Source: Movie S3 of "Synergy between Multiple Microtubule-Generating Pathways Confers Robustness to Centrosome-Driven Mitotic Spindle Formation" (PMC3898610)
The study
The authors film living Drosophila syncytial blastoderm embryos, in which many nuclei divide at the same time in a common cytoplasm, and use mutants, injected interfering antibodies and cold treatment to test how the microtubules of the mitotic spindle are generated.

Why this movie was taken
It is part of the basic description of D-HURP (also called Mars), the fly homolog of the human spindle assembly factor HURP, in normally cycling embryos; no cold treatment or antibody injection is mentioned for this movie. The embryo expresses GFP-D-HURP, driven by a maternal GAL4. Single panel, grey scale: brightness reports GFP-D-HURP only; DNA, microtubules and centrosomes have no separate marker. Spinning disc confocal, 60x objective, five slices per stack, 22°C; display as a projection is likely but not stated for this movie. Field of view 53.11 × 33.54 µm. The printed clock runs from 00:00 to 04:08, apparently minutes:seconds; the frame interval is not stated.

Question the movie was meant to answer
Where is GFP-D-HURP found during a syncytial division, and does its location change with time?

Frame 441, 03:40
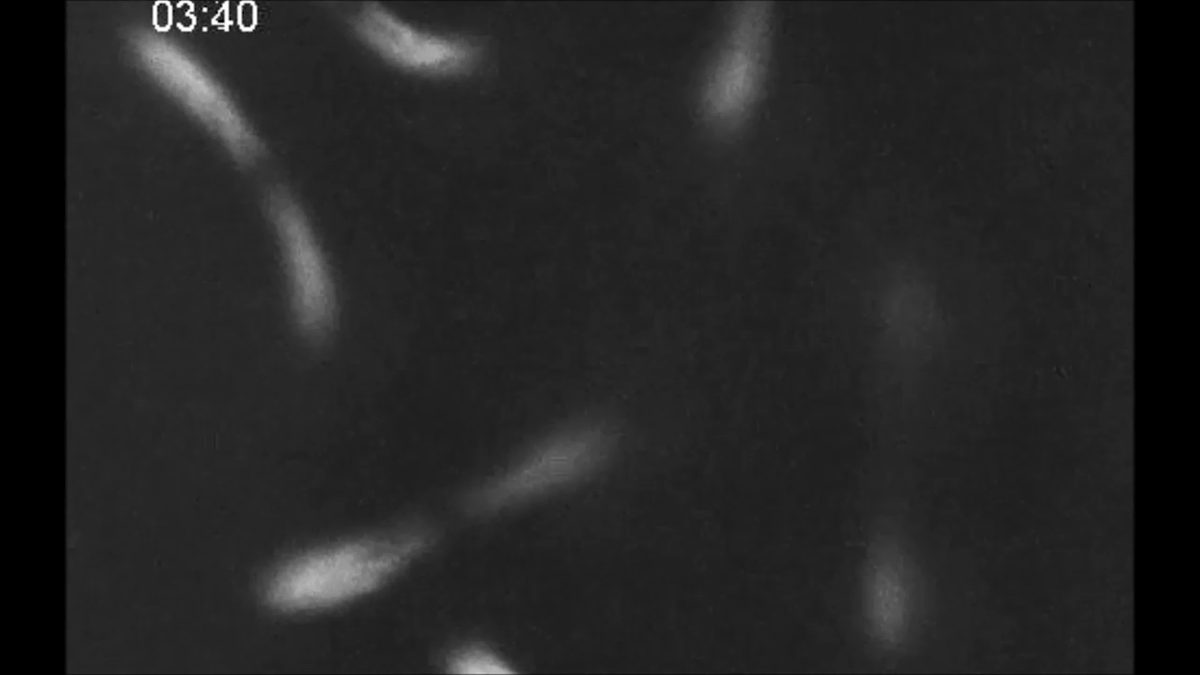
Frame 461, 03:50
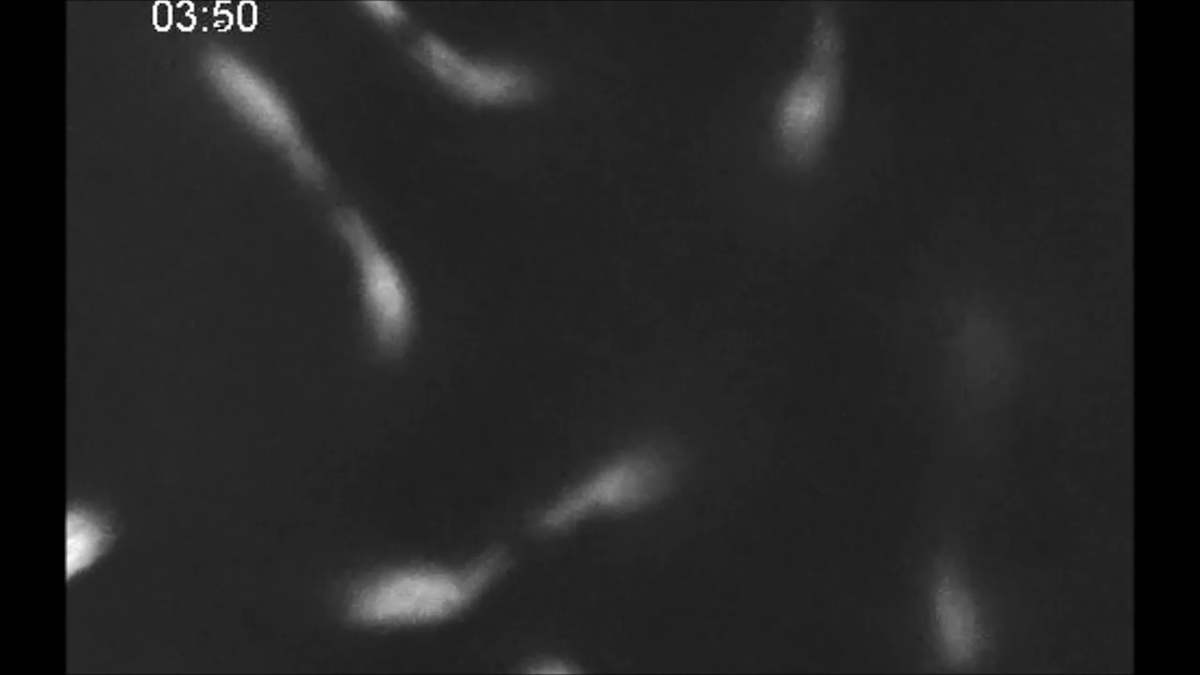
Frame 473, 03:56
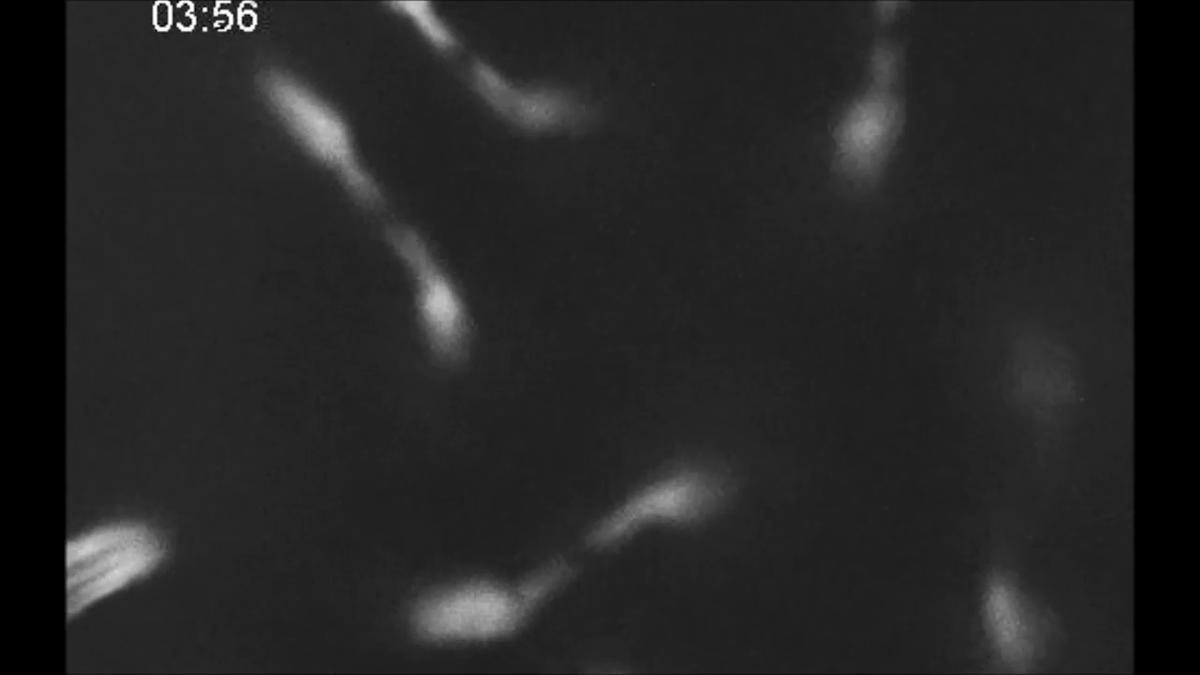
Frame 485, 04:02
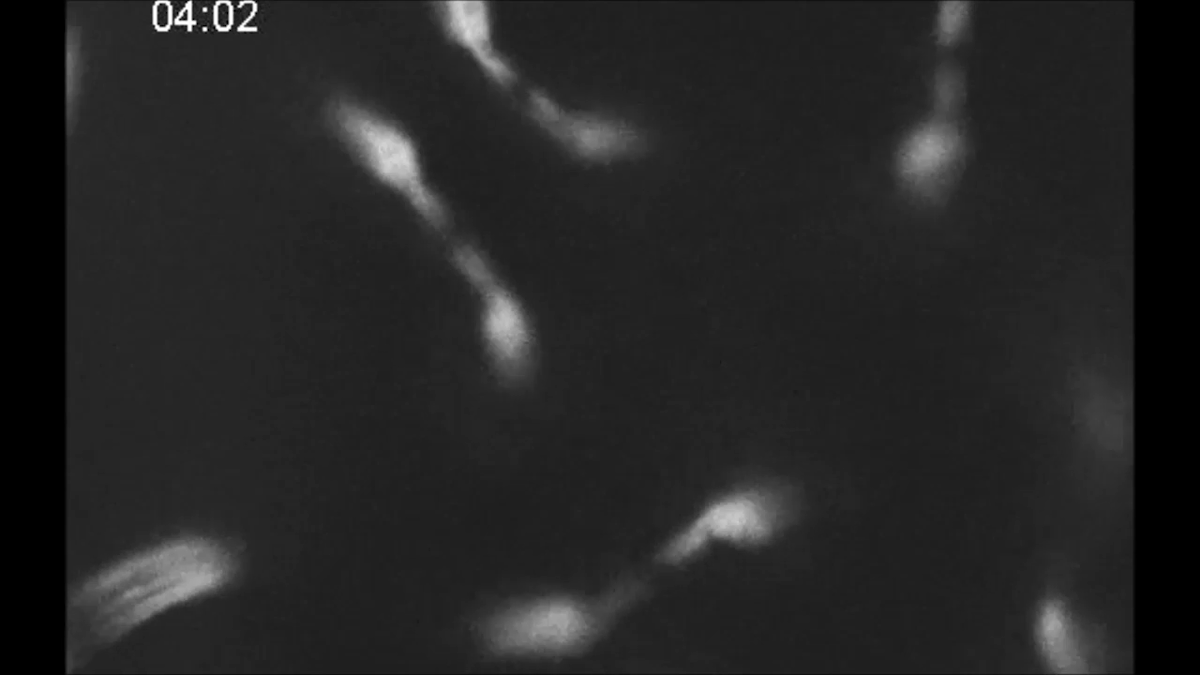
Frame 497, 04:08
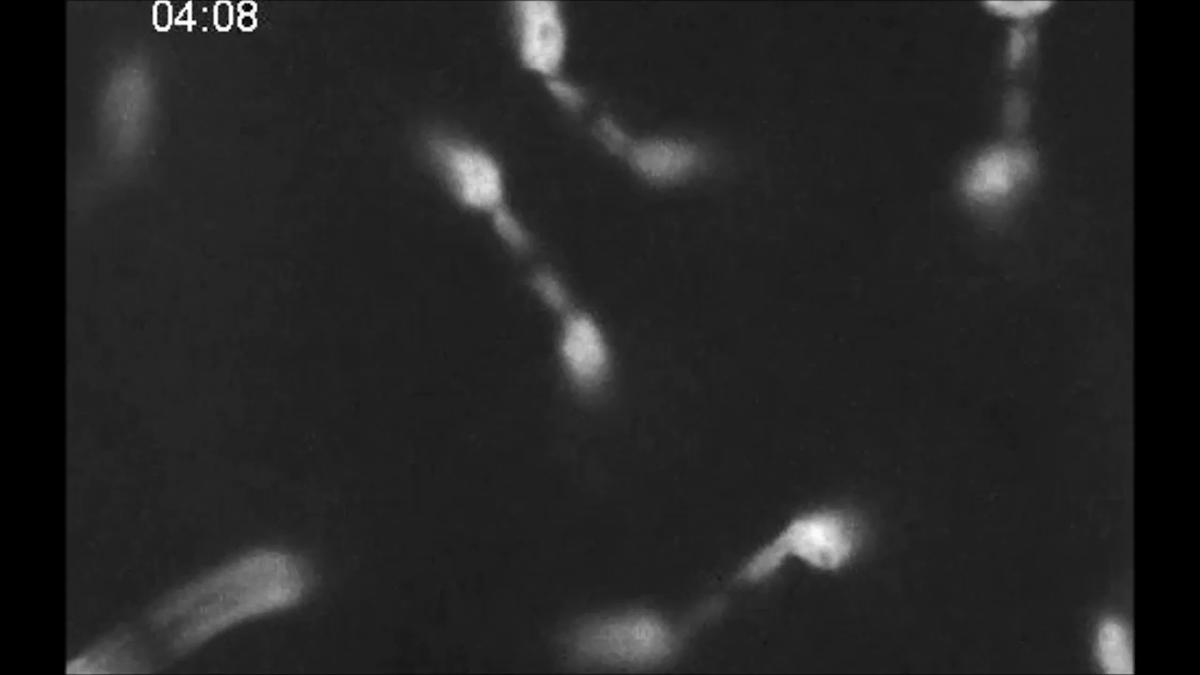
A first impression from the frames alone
Telophase stalks break into discrete D-HURP segments on each side of the midzone. Frames: by 04:08 the left spindle's stalks are short bright segments on both sides of the dark midzone, with dim notches near the bodies. Beaded stalks are also visible in the upper and upper-right neighbours, so this is not a feature of one spindle. A smooth taper would be expected if D-HURP simply faded with distance from the daughter nucleus. Inference: the segments could be the non-overlapping parts of interpolar microtubules, with D-HURP excluded from the antiparallel overlap and the notches marking reassembling envelope or severed fibres. This would be a distinct late D-HURP population, separate from the bodies.

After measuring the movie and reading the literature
Fly HURP marks two telophase spindle remnants
As fly embryo nuclei finish dividing, GFP-tagged HURP stays as one short bright piece on each side of a dark middle zone while the daughter nuclei brighten; tubulin in another embryo has a similar two-piece layout, so most of the pattern probably reflects leftover microtubules, although the dark middle is deeper for HURP.

When a syncytial division ends, two daughter nuclei re-form while a remnant of the spindle, the midspindle, still joins them. What would decide the meaning of D-HURP on this remnant, imaging it with tubulin, an overlap marker and an envelope marker in one embryo, is not available here. The cause is therefore inferred.

What is seen is firm but small. In 4 of 4 spindles of one embryo, each half-stalk carries a single segment and the middle is dark. In 7 of 8 arms a notch of 14-39% parts the segment from its body at the last frame. The notch deepens steadily in 5 of 8 arms; two fluctuate and one arm has none that lasts. The file shows each image twice, leaving about 13 real time points. Defocus is present but would not put a minimum at the middle of four differently tilted spindles.

The first reader asked whether tubulin has the same gaps. It largely does. In Movie S1, another embryo, telophase tubulin forms two lobes with a dim centre in 4 of 4 spindles. I then added the tubulin and histone profiles of that movie, to mimic a protein on both microtubules and chromatin. Notches appeared, deepened as the midspindle shortened in 6 of 6 arms of three spindles, and were as large as or larger than those of D-HURP. No severing or envelope barrier is needed, though neither is excluded.

Part of the interpretation survives as a possibility. Measured in the same way, the D-HURP centre is 0.13-0.28 of its flanks in 4 of 4 spindles, against 0.43-0.68 for tubulin at frames 215-233 in 4 of 4, and EB1 is strong in the midzone. That suggests real depletion where plus ends gather. Against it, the two proteins come from different embryos with unknown display scaling, the tubulin ratio drops to 0.36-0.63 with a stricter background, and one D-HURP spindle reaches 0.46 against its weaker lobe.

The source text says only that D-HURP returns to decondensing chromosomes. Figures 1-5 and 7 and the supplement show no telophase D-HURP; Figure 6 was not opened. The nearest paper opened, PMC3617137, already reports that full-length Mars is excluded from the anaphase central spindle, and PMC2705347 reports the telophase nuclear pool. The primary 2009 localisation paper was not available. What is left is an extension in time: in this embryo the known exclusion lasts into telophase, beside a short-lived pool on the half-bundles. It is a modest result.

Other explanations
(a) First reader: segments are non-overlap parts of interpolar microtubules, D-HURP excluded from antiparallel overlap. Not excluded; about 45% that it contributes, compatible with the above. For: ratio 0.13-0.28 in 4 of 4 D-HURP spindles against 0.43-0.68 in 4 of 4 tubulin spindles at frames 215-233; EB1 strong in the midzone in the correctly placed spindles; exclusion at anaphase published. Against: tubulin itself dips to half, which was the reader's own refuting test in part; with nuclear tubulin taken as zero, the tubulin ratio falls to 0.36-0.63; against the weaker lobe C reaches 0.46, inside the tubulin range; one embryo each; no overlap marker. (b) Severed fibres or an envelope barrier at the notches: about 10%; untested and not needed given a check. (c) Focus or depth: about 7%; accounts for dim arms and perhaps C asymmetry, not a central minimum in 4 of 4 tilts. (d) Compression, saturation, duplicated frames: about 2%. (e) Smooth fading from the nucleus: rejected in 7 of 8 arms, not in C upper. (f) Effect of overexpressed GFP fusion: 5-10%, untested.

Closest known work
NEAREST, opened: PMC3617137. Same protein and stage: full-length Mars is restricted to spindle poles and excluded from the central spindle at anaphase, needing the C-terminal half. Differs: fixed embryos; the text read does not describe telophase stalk segments or notches. What is left as new: that the central depletion lasts into telophase in live images, alongside a short-lived half-bundle pool. PMC2705347 (opened): endogenous Mars on anaphase spindles and decondensing telophase chromosomes; stalk not mentioned. PMC5192431 (opened): review; interpolar plus ends move to the equator in fly anaphase B. PMC9365851 (passages; abstract): human HURP prefers GDP lattice; a lead only. PMC4659922 (passages): nothing on telophase stalks. Zhang et al. 2009 (J Cell Sci 122:535), the primary localisation paper, was not found in the open collection and may already show this.

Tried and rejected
Beads: not supported, one segment per arm. Long-range tracking lost the bodies in UN, UR and C before about frame 470 and L upper earlier; discarded. Straight-line tracking failed before about frame 489. First EB1 lines missed three midspindles; EB1 outliers in a check (f215 spindle 2, f233 spindles 3 and 4) come from misplaced seeds. D-HURP ratios printed in a check used bodies as lobes; replaced by a check. In a check tubulin spindle 3 at frame 205 (0.40 and 0.17) is lopsided and early; including it widens the tubulin range to 0.40-0.68 (side background). In a check spindle 3 gave 0.94-0.99 in one arm, probably a misplaced nucleus, and is left out. My earlier wording that notches deepen steadily is narrowed to 5 of 8 arms.

